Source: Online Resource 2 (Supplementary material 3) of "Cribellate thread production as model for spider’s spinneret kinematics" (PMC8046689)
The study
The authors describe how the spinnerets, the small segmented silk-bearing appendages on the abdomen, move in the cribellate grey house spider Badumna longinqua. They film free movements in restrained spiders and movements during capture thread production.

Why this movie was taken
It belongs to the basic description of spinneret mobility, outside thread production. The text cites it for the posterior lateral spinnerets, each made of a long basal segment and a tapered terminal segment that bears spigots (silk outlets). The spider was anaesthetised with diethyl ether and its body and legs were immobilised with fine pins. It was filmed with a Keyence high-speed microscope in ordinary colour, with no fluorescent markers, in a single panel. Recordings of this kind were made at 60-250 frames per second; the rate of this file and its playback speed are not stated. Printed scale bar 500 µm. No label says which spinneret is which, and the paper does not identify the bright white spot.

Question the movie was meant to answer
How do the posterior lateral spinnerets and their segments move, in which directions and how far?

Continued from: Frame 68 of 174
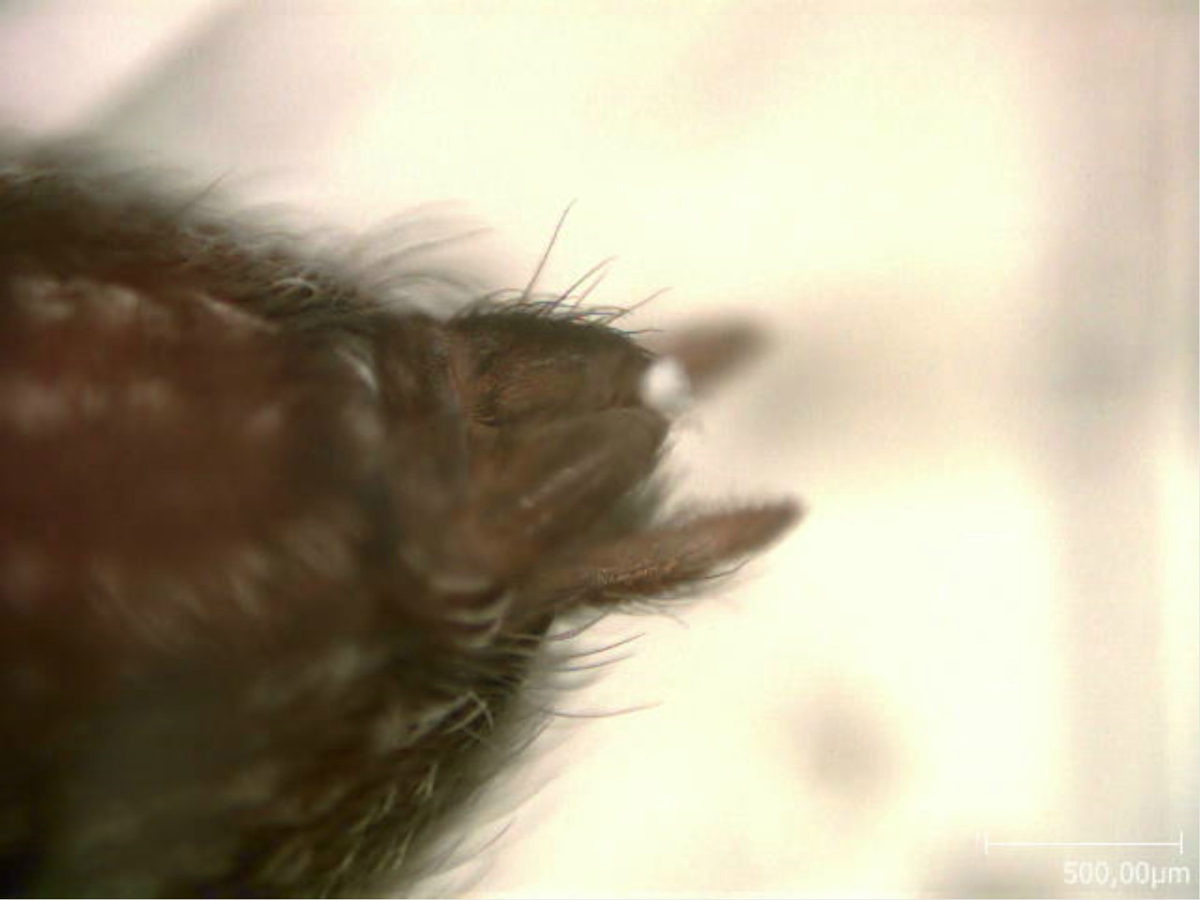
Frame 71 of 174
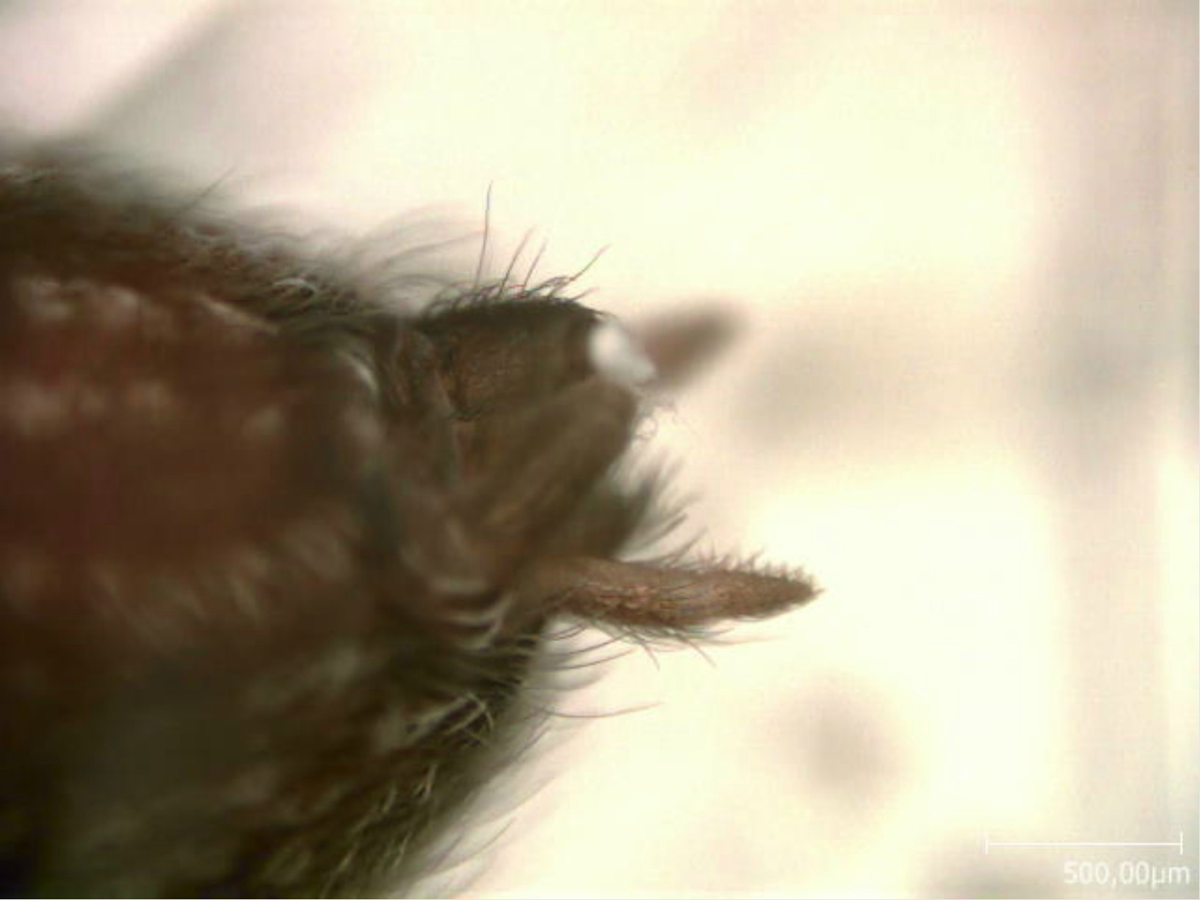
The near posterior lateral spinneret continues its abduction while the far one stays at nearly the same angle and draws in by only about 0.07 mm, again showing separate control. The near tip first eases outward and slightly back toward the abdomen through frame 70, then jumps about 0.14 mm in the last interval. Its shaft turns by roughly 20° overall, and the gap between tips widens from nearly 0.5 to about 0.7 mm.

The terminal segment comes into focus with its inner row of probable spigots exposed, so the spinneret probably also tilts or twists through depth. Its slight inward bend looks reduced, so the distal joint may add to the basal swing.

The blunt spinneret withdraws and tilts outward, its tip moving about 0.15 mm, also mostly in the last interval. Extension of one spinneret while its neighbours retract favours local muscle action over a shared pressure rise. The bristly structure between them is uncovered again, and the wisp curls at the white material without bridging the gap.

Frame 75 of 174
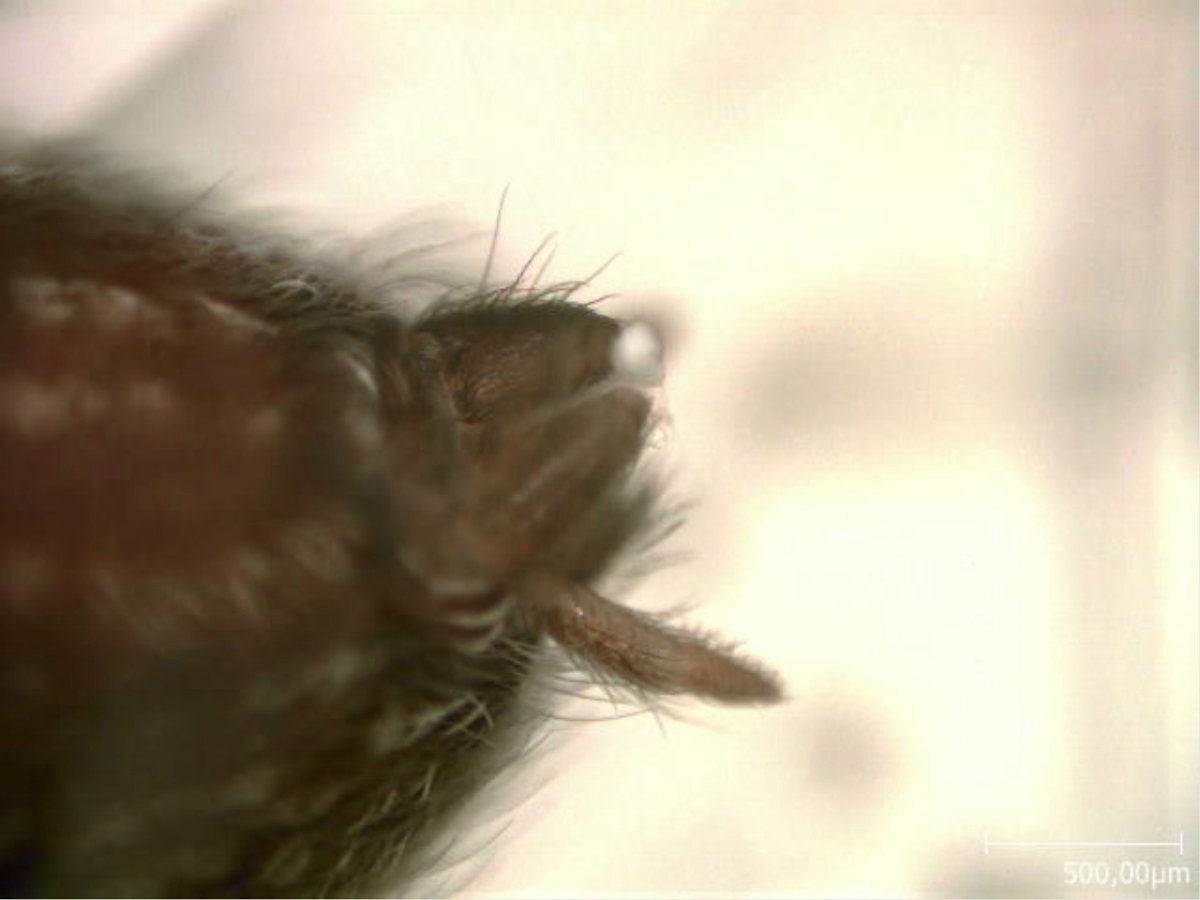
The near posterior lateral spinneret holds a moderately abducted pose through frame 74, then swings outward abruptly, its tip travelling about 0.29 mm in one frame interval. The shaft rotates by roughly 20° and keeps its slight inward bend, so the basal joint again seems to drive the stroke. Hold followed by a fast stroke suggests a sudden burst in the abductors, though release of opposing muscle tone with elastic recoil could look similar. The tip and probable spigots blur, so the terminal segment probably also tilts in depth.

In that same interval the far spinneret draws back by roughly 0.14 mm, leaving only a blurred edge beside the white material. The blunt spinneret extends by about 0.05 mm and a cleft opens between it and its neighbour. Simultaneous extension, retraction and abduction fit a coordinated but side-specific muscle command better than pressure alone. The wisp stays near the neighbour's tip as the cleft opens, so it may adhere there rather than to the white material.

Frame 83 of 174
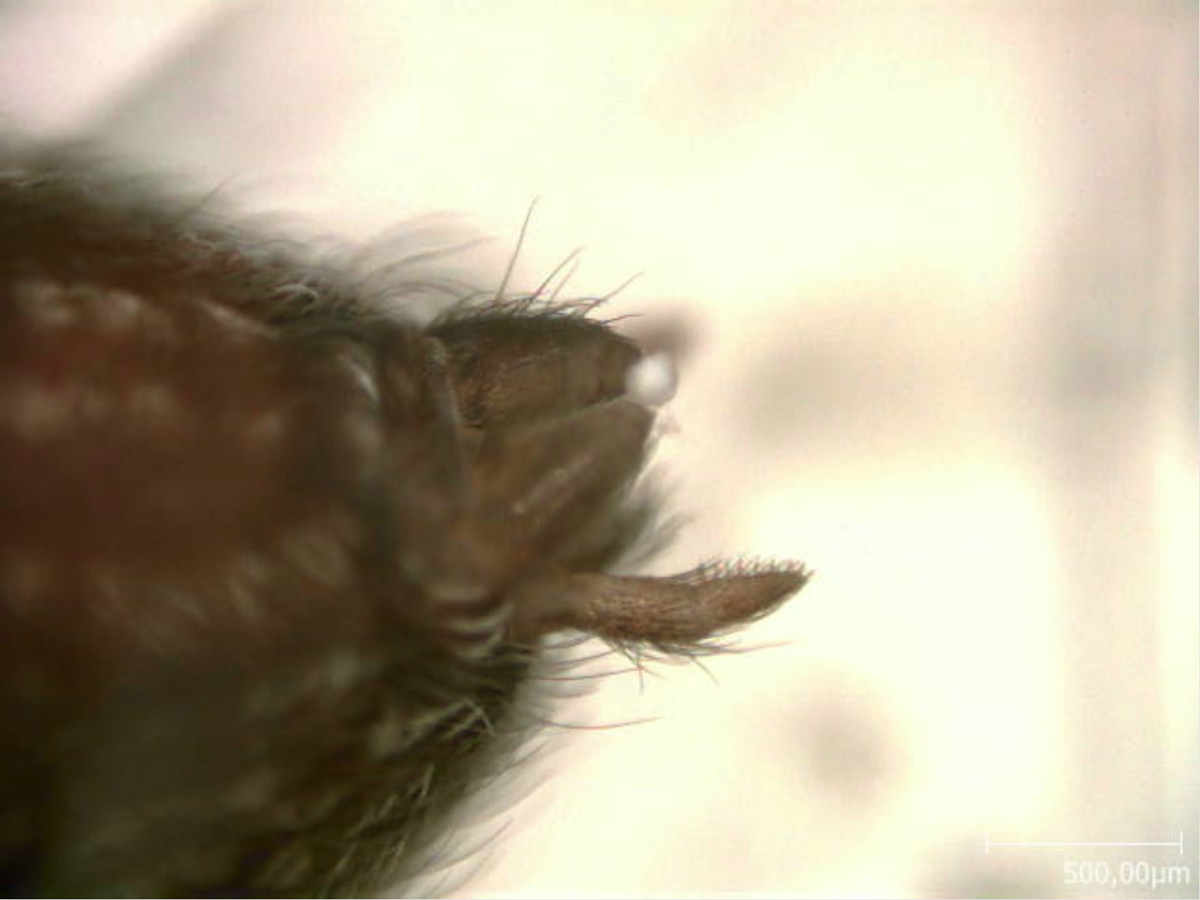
The near posterior lateral spinneret wavers at the end of its outward swing, then reverses it with a fast stroke. Its tip moves about 0.08 mm further out by frame 78, comes back by about the same amount by frame 80, swings out again by roughly 0.1 mm at frame 81, then adducts about 0.16 mm and 0.27 mm in the next two frame intervals. The shaft turns by nearly 30° overall while its inward bend persists or slightly deepens, so the basal joint probably drives the stroke and the distal joint holds the spigot-bearing edge toward the midline. That edge and the joint between segments come into sharp view. Small reversals before an accelerating stroke suggest opposing abductors and adductors competing until the adductors win, although sudden abductor release could contribute.

The far spinneret is nearly hidden by frame 79 but re-emerges slightly beside the white material during that final stroke, suggesting shared timing of unlike movements. The blunt spinneret behaves differently: its tip dips about 0.08 mm toward the midline and rearward, mostly by frame 78, then holds, so it is not simply carried by the stroke. No thread is visibly drawn out.

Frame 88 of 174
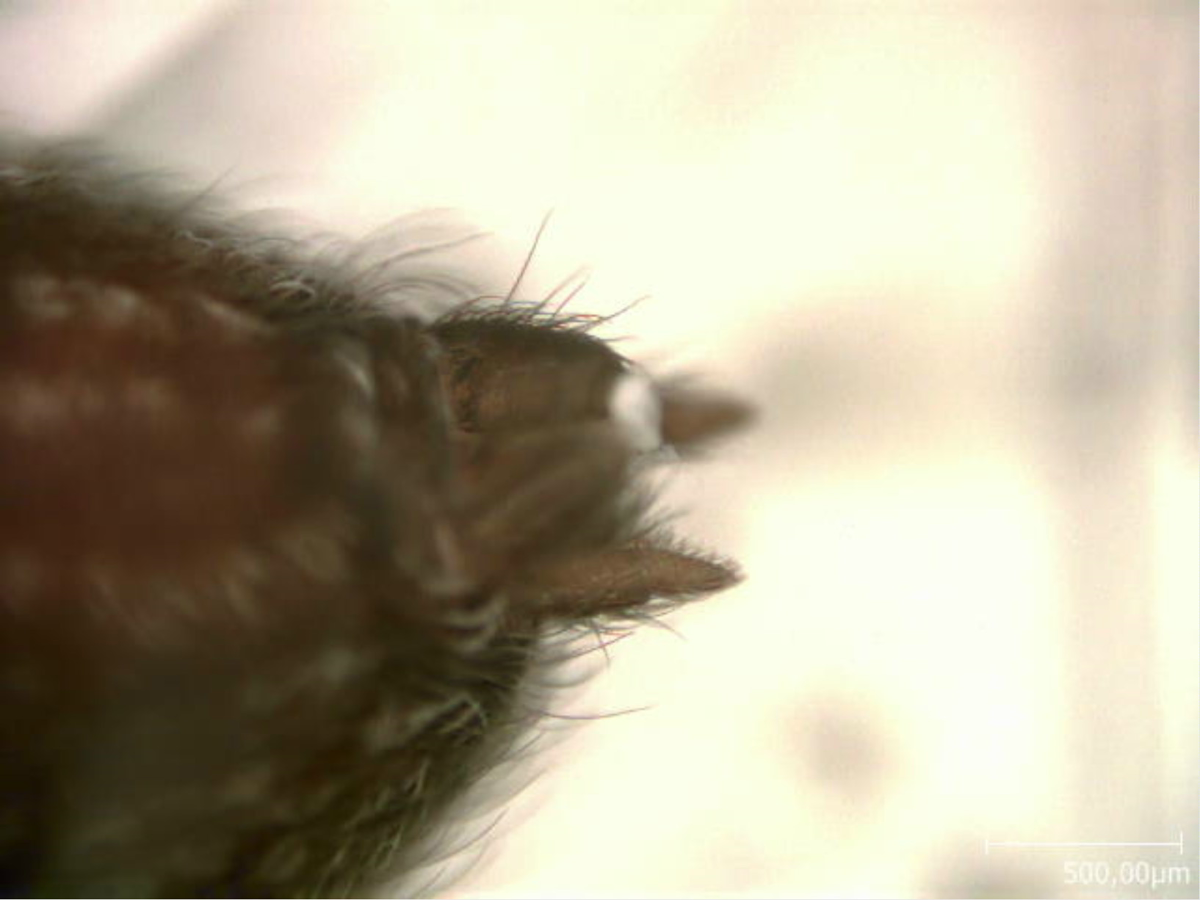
The posterior lateral spinnerets first move separately, then converge. The far one extends by about 0.2 mm from behind the white material by frame 85 and holds. Meanwhile the near one stays put until frame 84, after which its inward bend straightens, carrying the tip outward about 0.07 mm. Because the terminal segment turns more than the shaft, the distal joint clearly contributes here, whereas earlier strokes looked mainly basal.

The near spinneret then draws back by about 0.1 mm through frame 87, its base sinking behind the neighbouring tissue, so it retracts or tilts in depth. In the last interval both tips adduct by roughly 0.1 mm, cutting their gap from about 0.6 to 0.4 mm. This suggests shared timing of the adductors on both sides; as one spinneret extended while the other later withdrew, pressure alone is an unlikely driver.

The blunt spinneret also tips toward the midline. The white material looks elongated, probably because it turned or was squeezed; no thread bridges the pair.

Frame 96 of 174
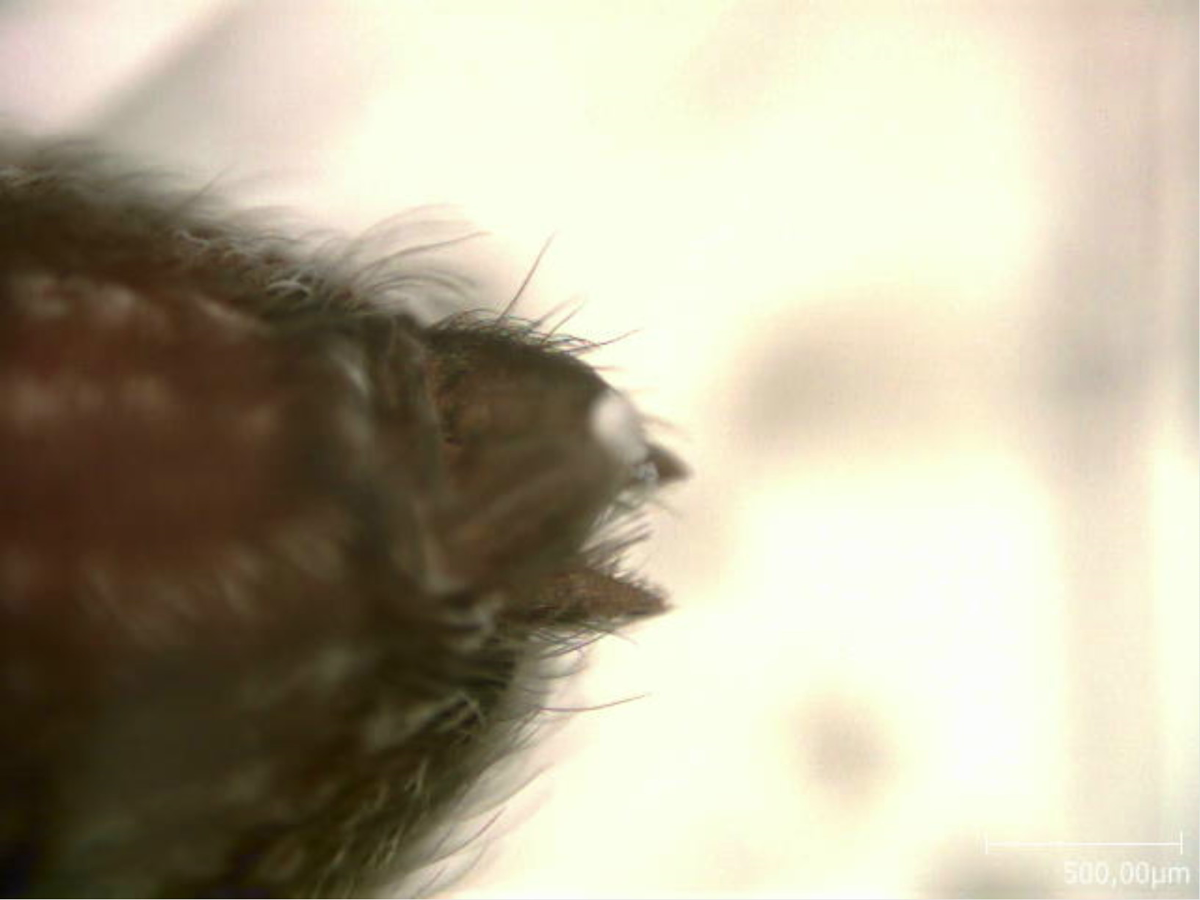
The posterior lateral spinnerets finish converging, then draw back together toward a more folded posture. In the first frame interval the far one adducts quickly, its tip moving inward about 0.11 mm while the near tip moves inward only about 0.03 mm, so the gap narrows from about 0.4 to 0.3 mm. After that both shorten steadily and almost equally, each ending roughly 0.18 mm closer to the abdomen than at the start, and the near tip also drifts about 0.1 mm outward, reopening the gap to about 0.35 mm.

The near basal segment slips behind its neighbours, leaving mainly the conical terminal segment exposed, so it is probably withdrawn, tilted in depth, or both. The blunt spinneret withdraws only about 0.05 mm. Slow, matched withdrawal on both sides fits bilateral retractor muscles, and unlike the earlier one-sided strokes, it is also compatible with falling haemolymph pressure. The near tip's outward drift still needs local control or passive recoil. No thread spans the gap.

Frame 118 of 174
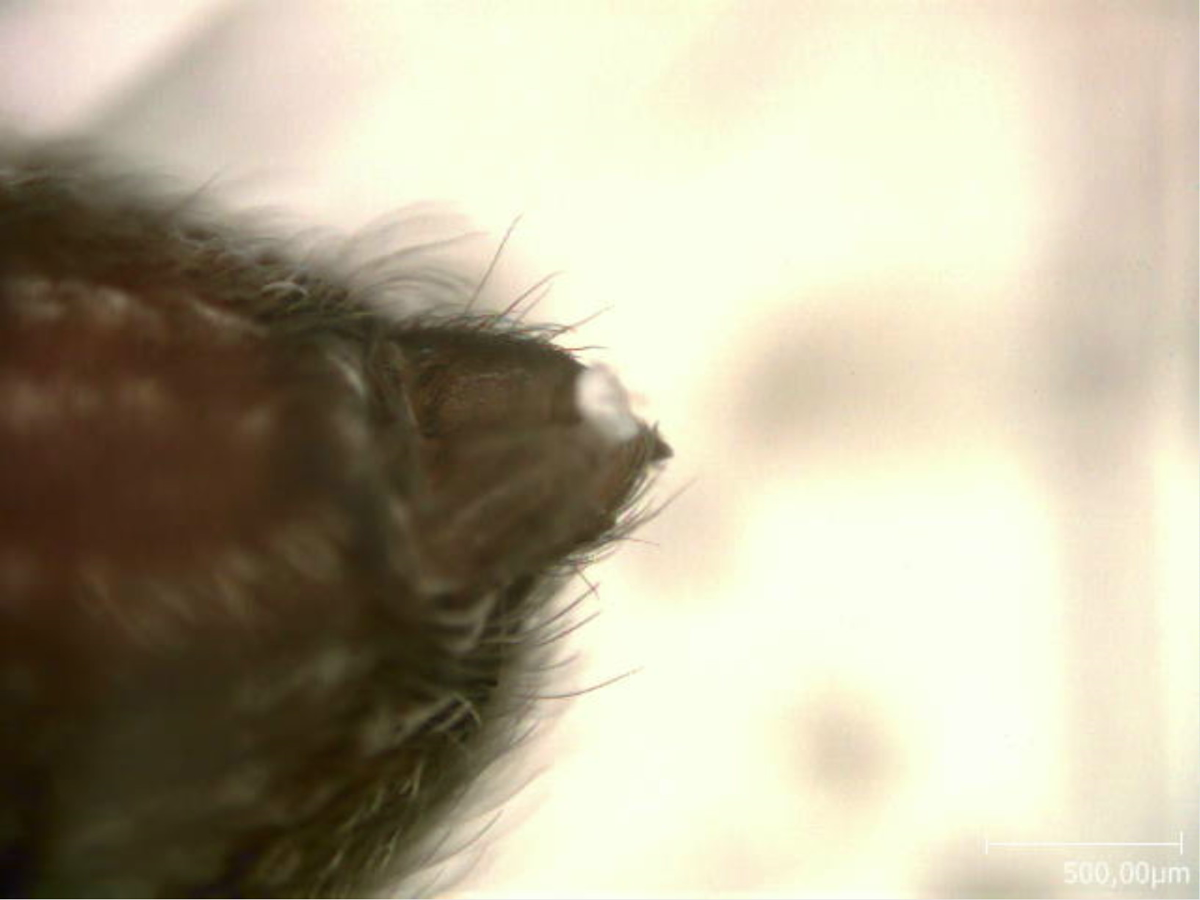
The spinnerets fold back into a compact, closed posture like the one in the first frame, and stay there. The near posterior lateral spinneret does most of the closing. It holds its pose to frame 100, then extends and swings inward by about 0.1 mm by frame 103. The far one, nearly hidden from about frame 98, slides out again beside the white material by frame 104. One frame interval after 105 then brings the near tip about 0.24 mm across to meet the far one, which hardly moves. The near terminal segment now lies obliquely along the blunt spinneret's rear edge, probably by adductor contraction at the base with distal flexion.

By frame 112 the near tip has settled against the white material, and the dark point still projecting beyond it is the far spinneret.

The blunt spinneret's tip withdraws by about 0.2 mm between frames 103 and 107, mostly alongside that stroke and with its basal fold. It then re-extends slowly by about 0.13 mm while the fold stays back, so it probably extends or tilts by itself, narrowing the remaining gaps. Adduction with retraction suggests coordinated muscles, perhaps with falling pressure; the stable end pose could be held by tone or joint elasticity. No thread is visible.

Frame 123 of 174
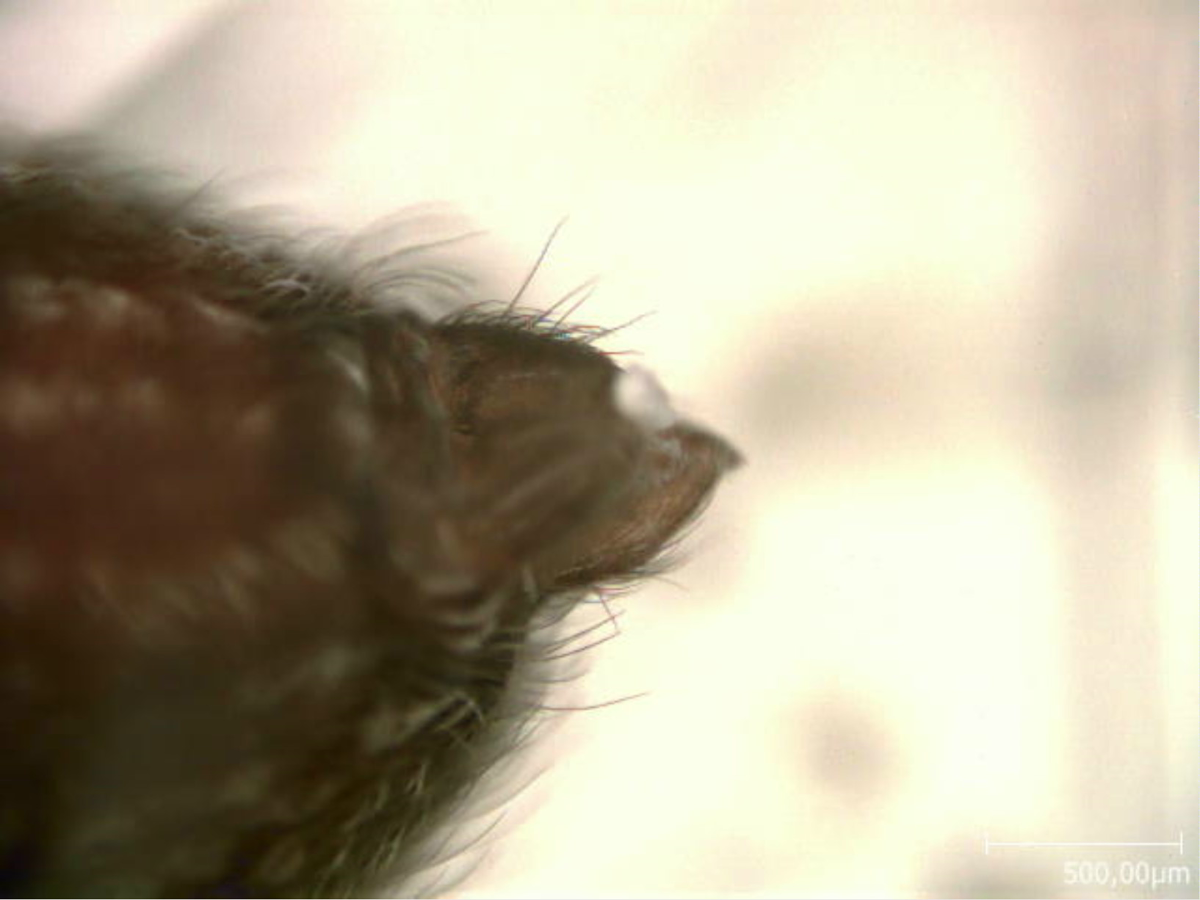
The closed spinneret group starts to unfold, protruding as a unit while the posterior lateral pair extends further than its neighbours. The compact pose holds through frame 120. The near spinneret's rear edge then begins to bulge from behind the blunt spinneret, and motion accelerates over the last two intervals. By frame 123 the blunt spinneret, its basal fold and the white material have all shifted rearward by about 0.09 mm, while most abdominal hairs barely move. The projecting point advances about twice as far, roughly 0.18 mm.

That leading point is the far spinneret: its darker outline emerges beside the white material and runs to the tip, with the paler near terminal segment lying across it and ending short of it. The pair thus extends overlapped, as if one.

The shared shift fits rising haemolymph pressure or relaxing retractors. The pair's extra advance probably needs local muscle action or release from the folded pose. The near terminal segment keeps an inward curve, so it is pushed out with little abduction. No thread is visible.

